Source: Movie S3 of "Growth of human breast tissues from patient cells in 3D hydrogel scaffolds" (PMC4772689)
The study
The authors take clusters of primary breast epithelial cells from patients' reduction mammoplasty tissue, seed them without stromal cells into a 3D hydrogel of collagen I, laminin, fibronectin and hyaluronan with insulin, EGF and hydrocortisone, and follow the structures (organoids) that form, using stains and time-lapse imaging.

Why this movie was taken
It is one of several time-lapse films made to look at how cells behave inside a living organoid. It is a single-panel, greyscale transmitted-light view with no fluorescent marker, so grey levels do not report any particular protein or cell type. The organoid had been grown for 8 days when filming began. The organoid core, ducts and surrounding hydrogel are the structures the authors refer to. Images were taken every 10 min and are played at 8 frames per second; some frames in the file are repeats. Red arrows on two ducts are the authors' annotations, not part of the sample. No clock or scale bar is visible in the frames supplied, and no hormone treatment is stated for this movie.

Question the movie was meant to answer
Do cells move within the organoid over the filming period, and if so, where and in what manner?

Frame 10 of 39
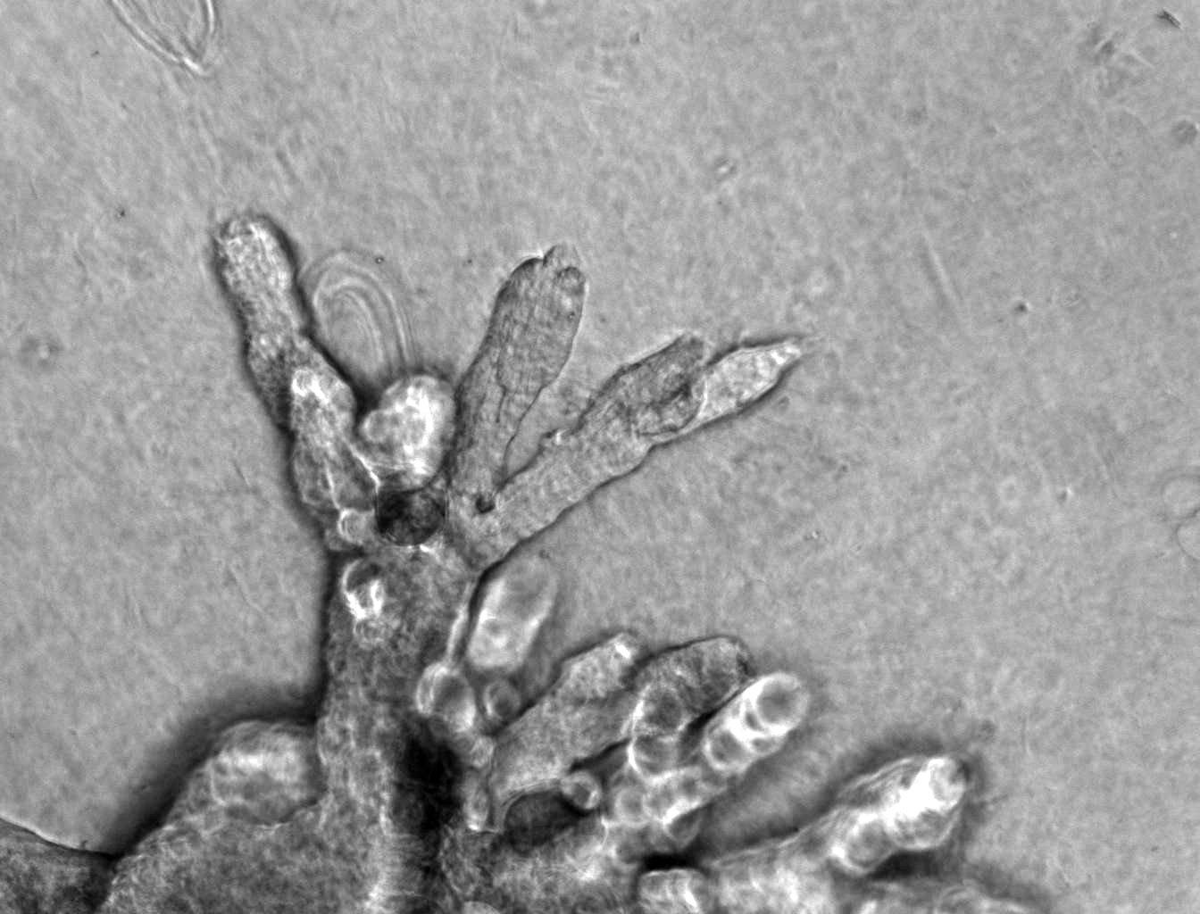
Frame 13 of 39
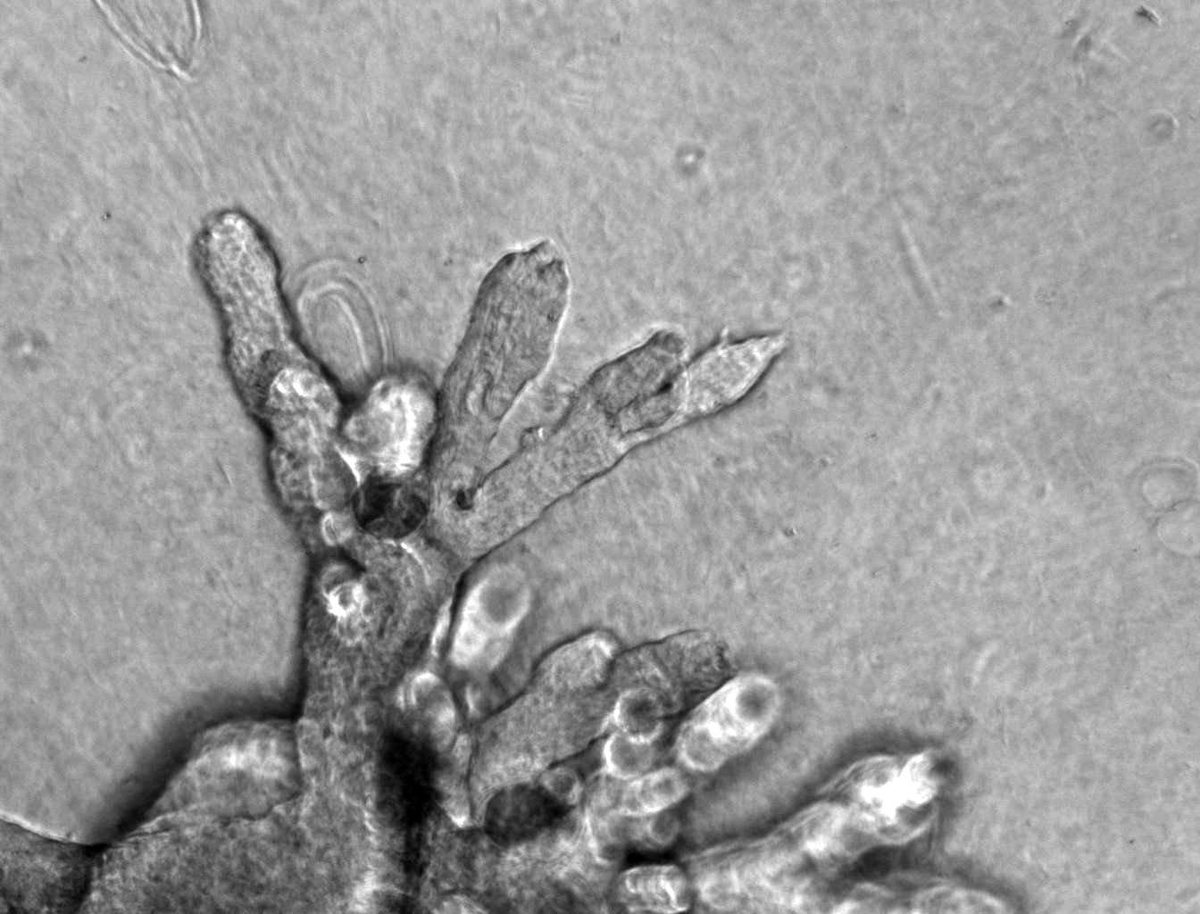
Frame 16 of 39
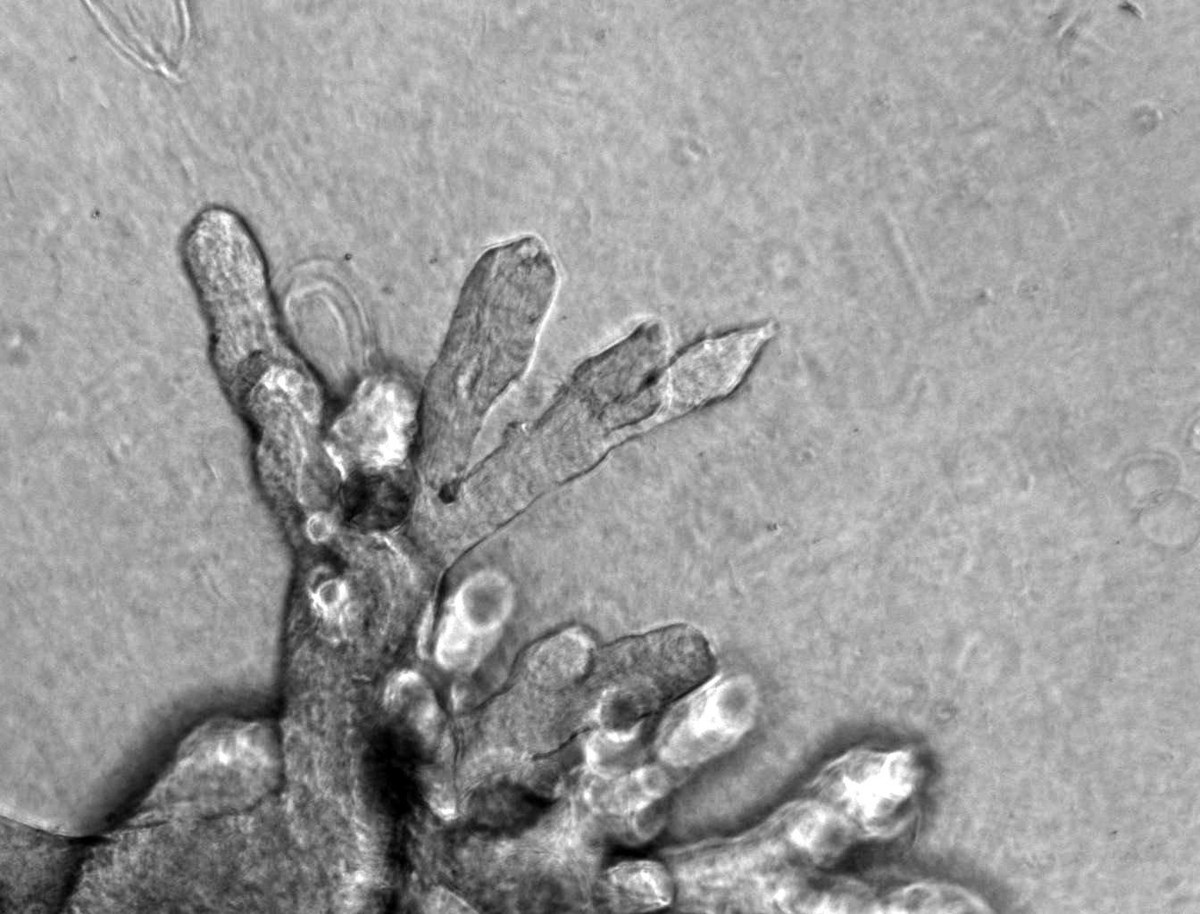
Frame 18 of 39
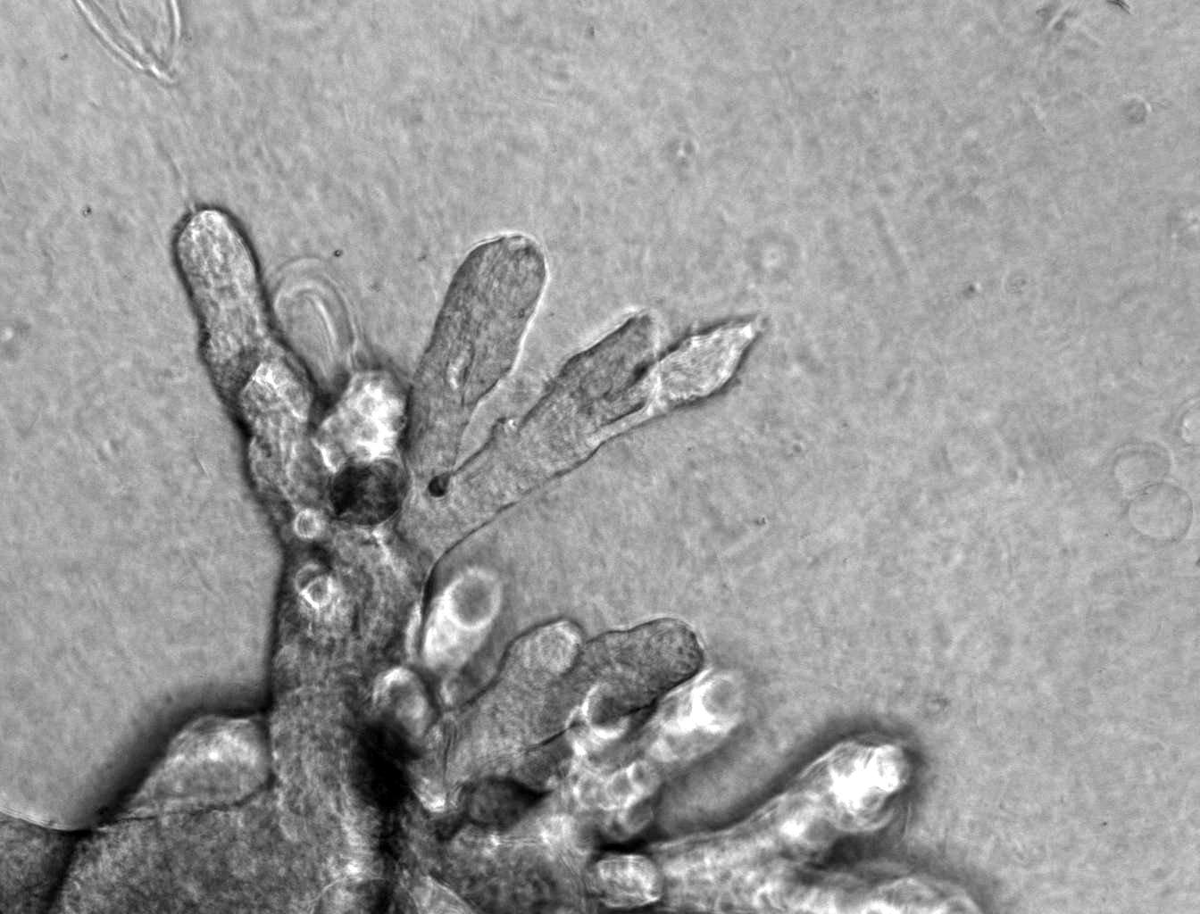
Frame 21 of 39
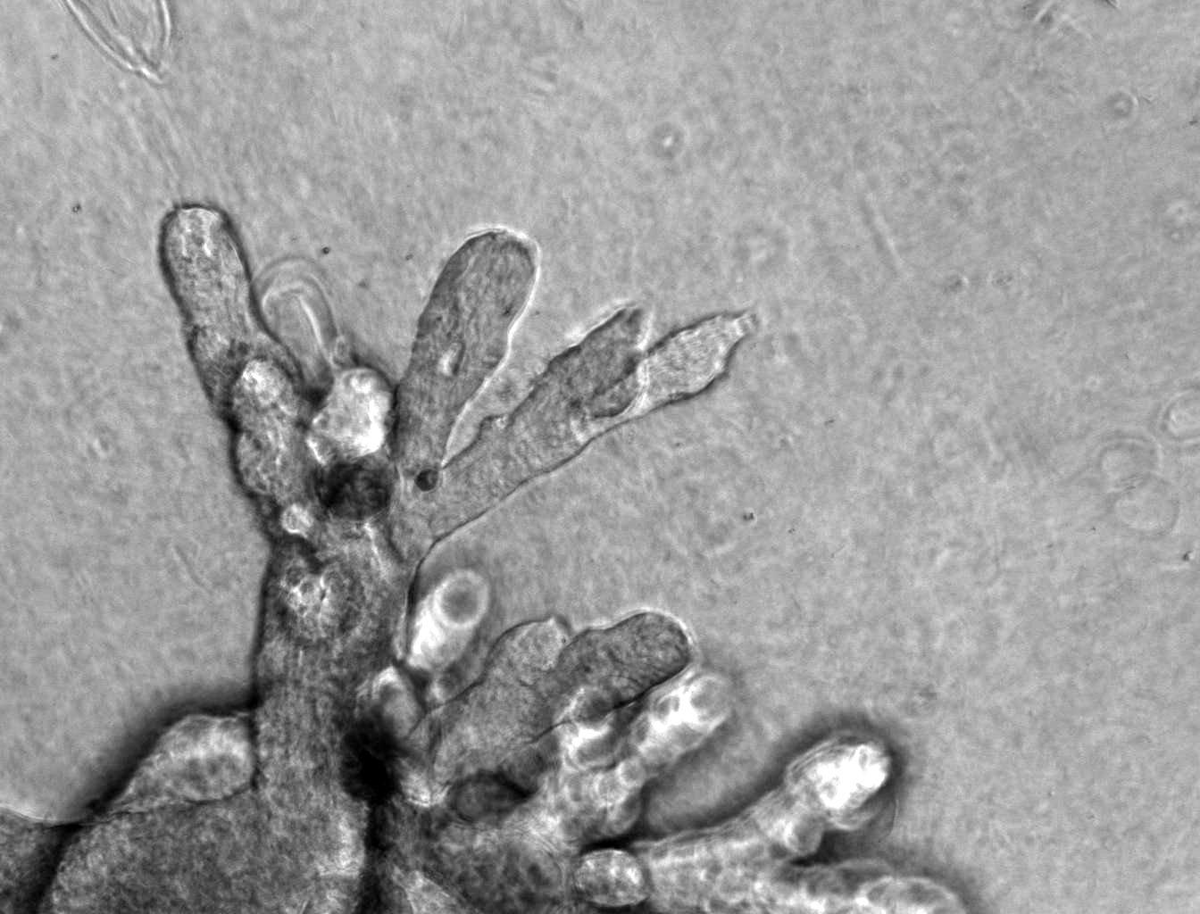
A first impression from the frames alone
Tissue flows tipward inside a duct whose outline barely lengthens, in two bouts separated by a pause. Seen: a pale slit, later a spot and then a ring, moves with its neighbouring texture away from the dark spot at the duct's base and closes on a nearly stationary tip. It moves mainly in frames 11 to 21, stalls until about frame 28, then resumes slowly. Inference: cells travel collectively within a cohesive duct and crowd behind a tip held by the matrix, so interior motion is partly uncoupled from elongation. Constant-length flow needs compaction, thickening, a return path in another plane, or exchange of cells with the trunk, and the film shows none of these clearly. Established: collective movement along branches is known in mammary organoids, so the constant length and the pause are the less expected parts. Focus drift could alter the apparent amount.

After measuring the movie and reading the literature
One side of a duct slides tipward
In one duct of a human breast organoid, material along one side of the interior slid towards the tip for about 100 minutes while the length from base to tip hardly changed; later inside and tip advanced together as the duct lengthened.

Three limits come first. The movement was found in one of the two arrowed ducts, on one side of that duct, and in one bout. No cells are labelled. No independent organoid in the movies opened repeats it.

What is seen: the film has 31 distinct time points. Between frames 11 and 21 a slit inside the blunt duct moved 16 px away from the base spot while the tip drew back 5 px, so the gap closed by 20 px. On the slit's side 12 of 16 texture windows closed on the tip by more than 5 px and none opened. On the opposite side 11 of 16 opened and 2 closed. Texture there moves like the gel outside, so I cannot say whether it is gel, another depth, or tissue going back. The claim must therefore be narrowed from 'tissue flows tipward' to 'one side does', and a return path is neither shown nor excluded.

The slit then stalled and the gap held at 140-144 px. The reported second bout is different: the tip advanced 14.2 px and the slit 9.5 px, and none of 34 windows closed on the tip. The duct was lengthening, with a small spike at its tip.

Focus drift was tested in Movie S5, the same recording continued. During a later defocus, 3 of 18 slit-side windows closed on the tip, the largest by 10 px, against 12 of 16 and 26 px in the bout. Focus may inflate the movement but is unlikely to make it. The control was poor on the opposite side, where 10 of 19 windows opened. The second arrowed duct spoke against generality: 4 of 23 windows.

The best explanation is collective movement along part of a branch before its tip advances. That cells crowd, and that matrix holds the tip, are untested; widths help little.

The source paper marks this duct with a tipward arrow, reports migration along ducts and cyclic elongation, and shows this duct's leader cell and elongation in Fig. 4d,e. Figures S6, S8 and S9 add no motion; the methods file could not be opened. The nearest paper, PMC10903482, measured cells in human mammary branches outrunning the tip, jamming and reversing, every 108 min on average. PMC8115695 reports pauses and discontinuous elongation. What remains is an order of events in one cycle of one duct, which is a lead and not a finding.

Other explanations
1) Two-way movement: tipward on one side or depth, baseward on the other, as circulation or shear (about 12%). For: 11 of 16 opposite-side windows move away from the tip; a dark dot by that wall moves about 16 px baseward. Against: gel texture outside the duct moves the same way, and the control shows similar opposite-side motion. Not excluded; the report's statement that no return path is seen is therefore untested.
2) Focus drift alone (about 10%). For: edges turn from dark to haloed, slit becomes ring; control windows move up to 10 px on the slit side. Against: 3 of 18 versus 12 of 16. It may inflate the amount.
3) A cleft that shortens and rounds without bulk flow (about 8%). For: it does shorten. Against: texture windows up to 170 px along the axis also close on the tip.
4) Tilt or bending (about 5%). Against: it should move interior and tip together.

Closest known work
Nearest: PMC10903482 (opened, passages). Human primary mammary organoids in collagen: cells in branches move collectively in and out, 108 min on average between reversals (52 events, 8 branches), with short rests; outward cells exceed tip speed, jam at the tip and reverse; relative tip thickness rises. Same: interior movement outruns the tip and stops after about 100 min. Different: nuclei tracked; here a stall and no shown reversal, one side only, mixed hydrogel, cell clusters.
PMC8115695 (opened, passages): stalk cells up to 1 um/min, changing direction or pausing; branch elongation discontinuous.
PMC4772689 (source, opened): tipward arrows; Fig. 4d,e elongation of this duct.
PMC10300433, PMC10112963: abstracts only, not opened.
LEFT AS NEW: only the order interior movement, stall, leader-cell spike, advance, in 1 cycle of 1 duct.

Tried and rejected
Gel registration by phase correlation: inconsistent long-range residuals, and discrete gel marks do not shift together, so only distances within the duct are used. Whole-width flow: rejected by the count, 15 of 38 windows close and 13 of 38 open. Second duct as repeat: 4 of 23 close in frames 11-21; in frames 29-39 0 of 26 close and 14 of 26 open, with a weak tip match of 0.66. S4 as repeat: left duct shaft [11, 13] px and tip [8, 14] px move almost equally, junction [20, -4] px, background noisy. Control grid in S5: first run spread -5.1 to +10.4 px relative to the spot, omitted from my first report; second run slit side 3 of 18 close, centre 0 of 9 close and 2 open, opposite side 0 of 19 close and 10 open. Halo brightness as a focus measure: fell as defocus grew, so not used. Duct widths as a crowding test: confounded by halo.

